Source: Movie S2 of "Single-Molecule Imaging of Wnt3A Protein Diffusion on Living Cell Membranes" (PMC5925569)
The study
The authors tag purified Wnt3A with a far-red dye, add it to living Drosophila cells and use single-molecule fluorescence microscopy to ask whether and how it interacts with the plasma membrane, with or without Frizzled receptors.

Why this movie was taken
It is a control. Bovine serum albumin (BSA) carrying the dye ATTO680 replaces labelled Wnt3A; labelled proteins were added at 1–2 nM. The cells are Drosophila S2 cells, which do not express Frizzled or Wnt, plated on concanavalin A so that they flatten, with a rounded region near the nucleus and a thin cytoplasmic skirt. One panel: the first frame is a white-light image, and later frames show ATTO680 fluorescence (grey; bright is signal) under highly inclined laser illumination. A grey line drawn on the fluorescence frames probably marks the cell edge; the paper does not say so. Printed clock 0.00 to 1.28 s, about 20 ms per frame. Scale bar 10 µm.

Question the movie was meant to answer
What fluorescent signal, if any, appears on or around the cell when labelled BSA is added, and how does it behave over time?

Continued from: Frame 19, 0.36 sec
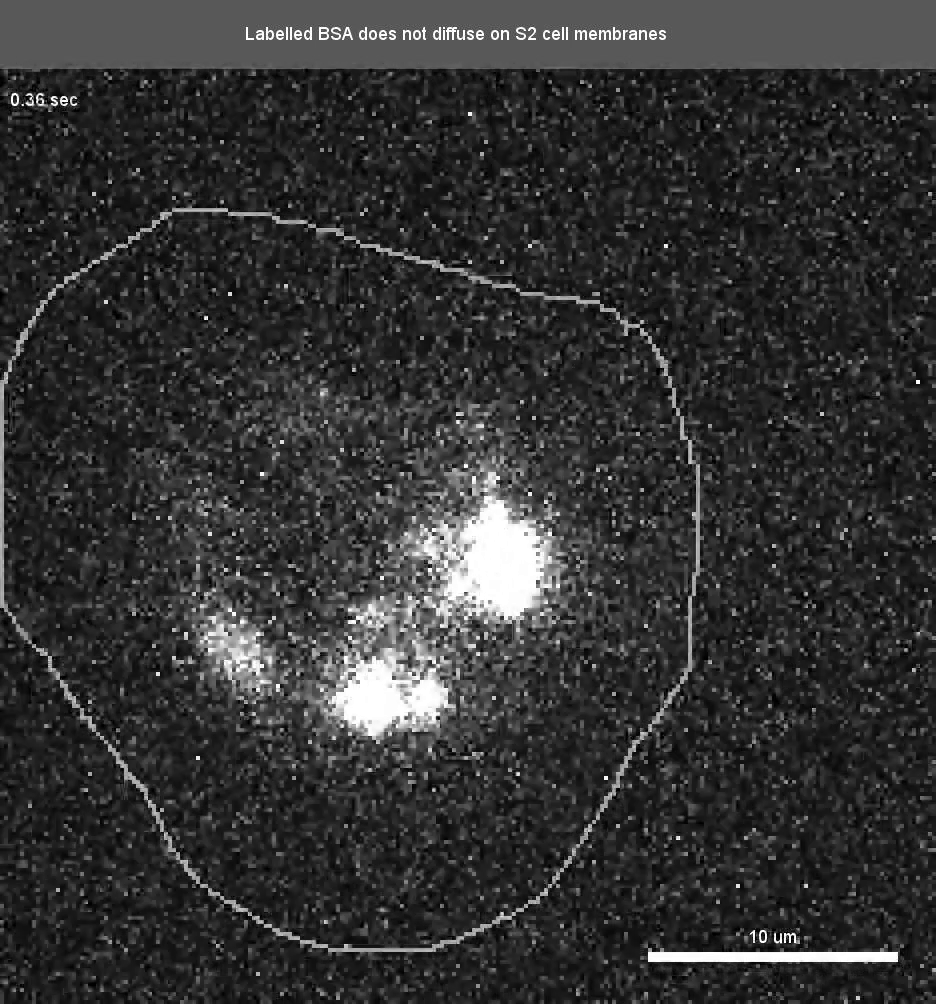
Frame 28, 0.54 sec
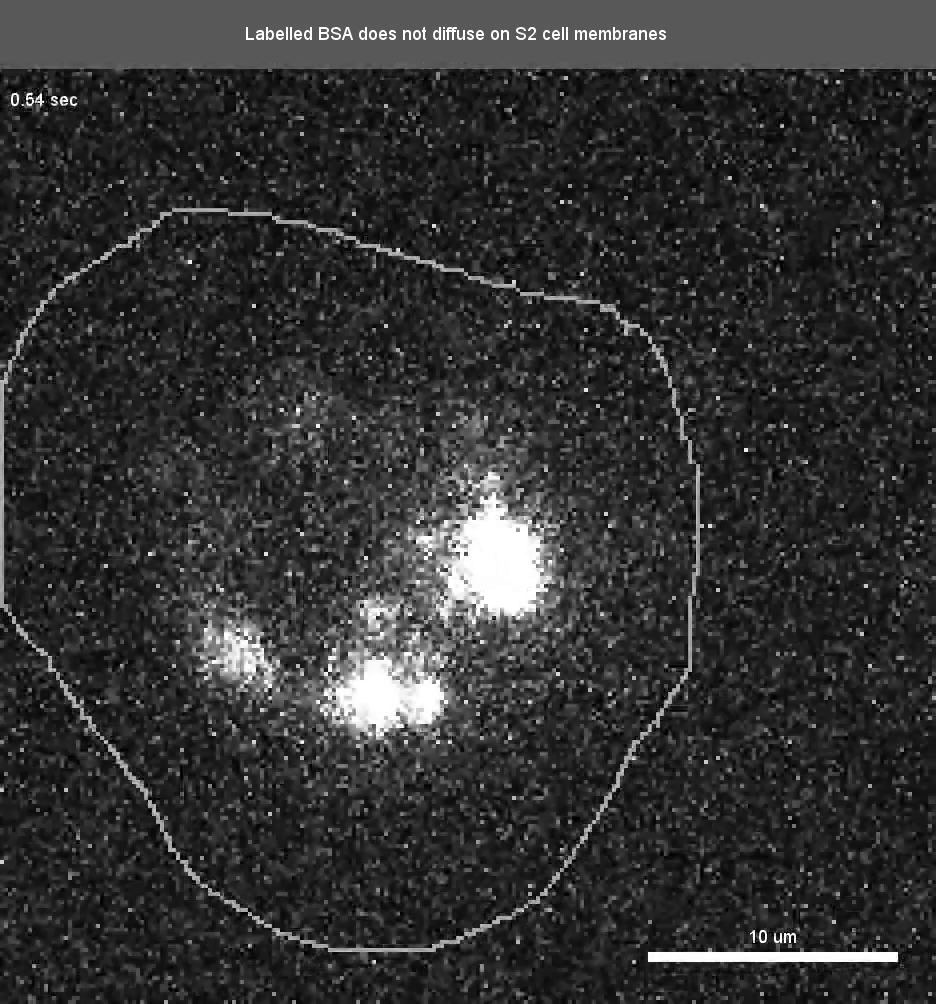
The S2 cell's membrane still retains no BSA that can be followed, with the clock now at 0.54 s. At 1–2 nM, each cubic micrometre of medium holds about one BSA molecule, so the exposed surface is probably meeting BSA continually without holding it, as expected of a protein with no lipid anchor. Bright pixels in the skirt do not build a track or a lasting fixed spot, although brief contacts could still be missed.

The organelles keep their arrangement. Since 0.04 s, sustained transport at 1 µm/s would have carried a compartment about 0.5 µm, or three camera pixels; none has shifted that far, which strengthens the view that they are parked. The saturated cores of the paired compartments look slightly smaller at 0.54 s than at 0.36 s. Slow bleaching is possible, but the unsaturated compartment shows no clear loss, so flicker remains sufficient. Bleaching alone would not identify the source, because autofluorescent material and dye-labelled cargo can both fade.

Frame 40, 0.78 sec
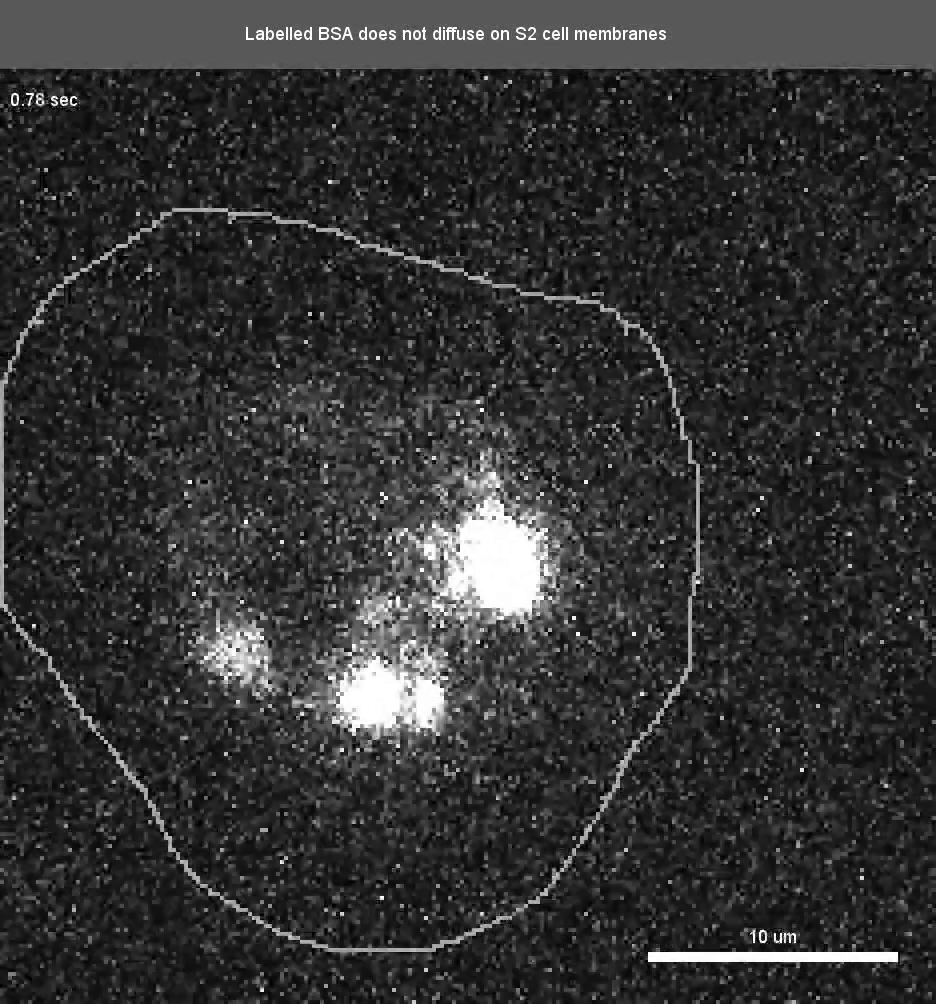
The S2 cell's membrane still retains no BSA that can be followed. From 0.64 to 0.78 s, no spot in the skirt persists in place or links into a path, so non-specific sticking of protein or dye remains undetectable here, apart from contacts too rare or brief to see.

The organelles keep their arrangement. A weak haze also recurs on the far side of the granular centre, so the haze and large compartments partly encircle a darker region several micrometres wide. That region could be the nucleus, with lysosomes or endosomes clustered around it as in many cells, but there is no nuclear marker.

"Parked" need not mean tethered: micrometre-sized bodies in crowded cytoplasm would probably diffuse less than a camera pixel or so since 0.04 s. The unsaturated compartment looks slightly weaker at 0.78 s, but the change is within its flicker, so bleaching is not established and the signal's source stays open.

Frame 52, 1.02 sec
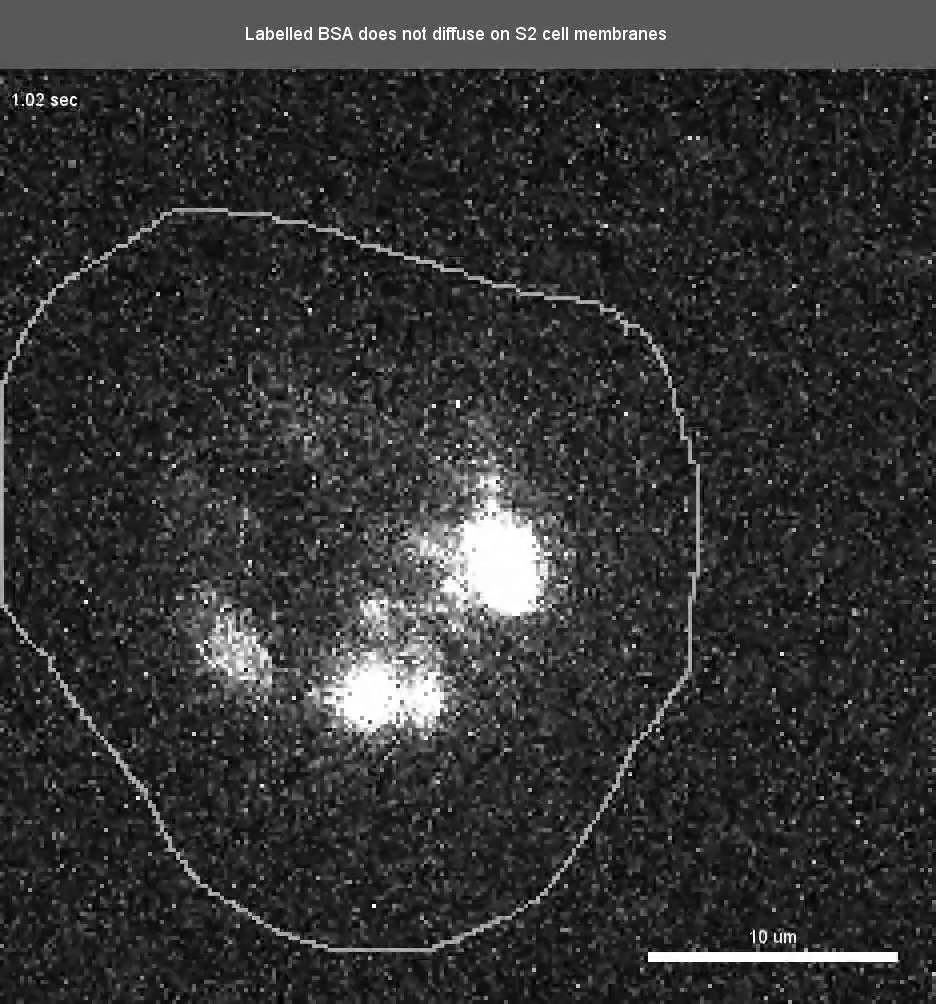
The S2 cell's membrane still retains no BSA that can be followed: from 0.88 to 1.02 s, no spot in the skirt persists or links into a path. BSA also leaves no lasting fixed spot there, so the result suggests a lack of capture rather than BSA bound but unable to diffuse. This movie contains no spot known to be a single ATTO680 molecule, so its sensitivity has to be judged against labelled Wnt3A imaged in the same way.

The organelles have neither moved nor gained signal appreciably. Sustained transport at 1 µm/s would by now have carried one about 1 µm, some six camera pixels, which would be obvious. The unsaturated compartment is about as bright as at 0.78 s, so its slight weakening then was probably flicker. The paired compartments look less saturated at 1.02 s, but were brighter one exposure earlier. Stable signal over one second fits either autofluorescence or BSA taken up before imaging.

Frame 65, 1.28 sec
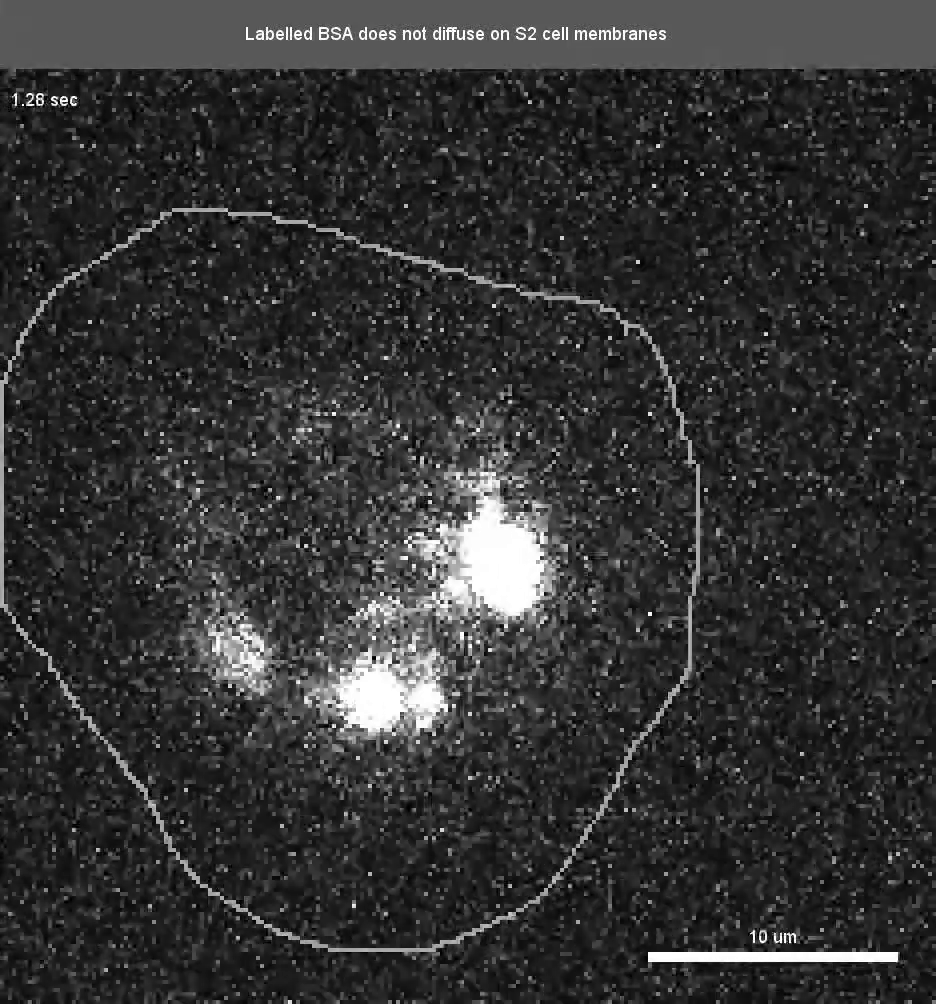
The S2 cell's membrane ends the movie without retaining any BSA that can be followed. From 1.14 to 1.28 s, no spot in the skirt persists or links into a path. At 1 µm²/s, a membrane-held molecule could have wandered about 2 µm since 0.04 s, enough to reveal a track if its dye lasted. Outside the cell there are no lasting fixed spots either; serum albumin normally lacks the mannose-rich glycans that concanavalin A grips, so the coating would not be expected to hold it. In this cell, neither the protein nor its ATTO680 tag produces detectable membrane diffusion, so similar tracks with dye-labelled Wnt3A would probably need another cause, such as its lipid.

The organelles remain parked: the large compartments have moved less than about 0.05 µm since 0.04 s, and the paired bodies keep their gap and spacing. The unsaturated compartment shows no fading beyond a percent or two, whereas the unsaturated rims of the brightest and paired compartments have lost perhaps 2 to 4%. That would fit slight bleaching, but both autofluorescent material and dye-labelled cargo can bleach. Their signal remains either autofluorescence or BSA taken up earlier; an unlabelled cell would help decide.

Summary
The S2 cell offers a broad, flat membrane skirt that lacks Frizzled, and BSA has no lipid with which to anchor itself there. At 1–2 nM, BSA probably meets this surface continually, but free molecules should cross about 2 µm per exposure and blur into background. Only captured molecules should form spots.

At 0.00 s the white-light image shows a well-spread cell with its organelles crowded centrally. From 0.04 to 1.28 s, no spot in the examined skirt persists, and brief flickers there recur nearby no more often than chance and are no denser than over the medium. The skirt's faint glow fades outward from the centre to nearly the level of the medium, as spilled or out-of-focus light would.

The strong signal comes from a few micrometre-sized compartments in the granular centre. They are already present at 0.04 s and have moved less than about 0.05 µm by 1.28 s, without detectable filling. The rims of the brightest ones fade by perhaps 2–4%, consistent with slight bleaching, while the dimmest compartment does not. Smaller sources, 0.6–1 µm across, also stay lit in place throughout. The kymograph, which crosses mainly the granular centre, shows weak, stationary flicker and no slanted track. These compartments hold either autofluorescent material or BSA internalised before imaging.

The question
With labelled BSA present, the skirt membrane shows no convincing spot, mobile or fixed. The only lasting signal lies in the granular centre, as stationary compartments plus weak haze and small patches. The movie therefore answers partly: within this cell and about 1.2 s, it shows no lasting, diffusing BSA population.

The paper's labelled Wnt3A movies show what capture looks like: about 2–6 compact spots per 100 µm² in an exposure, against about 0.3 in this skirt and 0.5 over the medium outside, at the same distinctness above noise. Synthetic spots as distinct as typical Wnt3A ones, wandering at 1 µm²/s, can nearly always be followed in this skirt. The comparison is approximate, because dye brightness, display and compression may differ.

The movie cannot exclude rare or sub-exposure contacts, or binding hidden beneath the glare of the centre. It contains no confirmed single dye, and it does not identify the compartments' signal.

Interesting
1. Two refractile bodies look alike in white light at 0.00 s, yet one coincides with a saturated compartment and the other with a much dimmer one throughout. They could differ in stored pigment, maturity or endocytosed cargo, or simply in focal height. The mismatch is fairly certain, its cause unknown. Emission spectra, lysosome and lipid-droplet dyes and a focal series, in cells with and without BSA, would help decide.

2. The brightest compartment matches a faintly ringed, weakly refractile body, with a core about 3 by 3.5 µm. It could be a large endosome, macropinosome or lysosome; this is a moderate-confidence guess. A body that size filled with medium at 1–2 nM would hold only some 10–20 BSA molecules, probably too few for so intense a glow, so either BSA has been concentrated or the glow is autofluorescence. A Rab7 or Lamp1 reporter, plus a BSA time course at uptake-permissive and low temperature, with unlabelled cells alongside, would test it.

3. Compartments and haze partly encircle a slightly darker region, which could be the nucleus excluding them. Confidence is low, because a few bodies can form an arc by chance and refractile granules continue across the region in white light. A live DNA stain would locate the nucleus, and microtubule depolymerisation would test whether the clustering depends on microtubules.

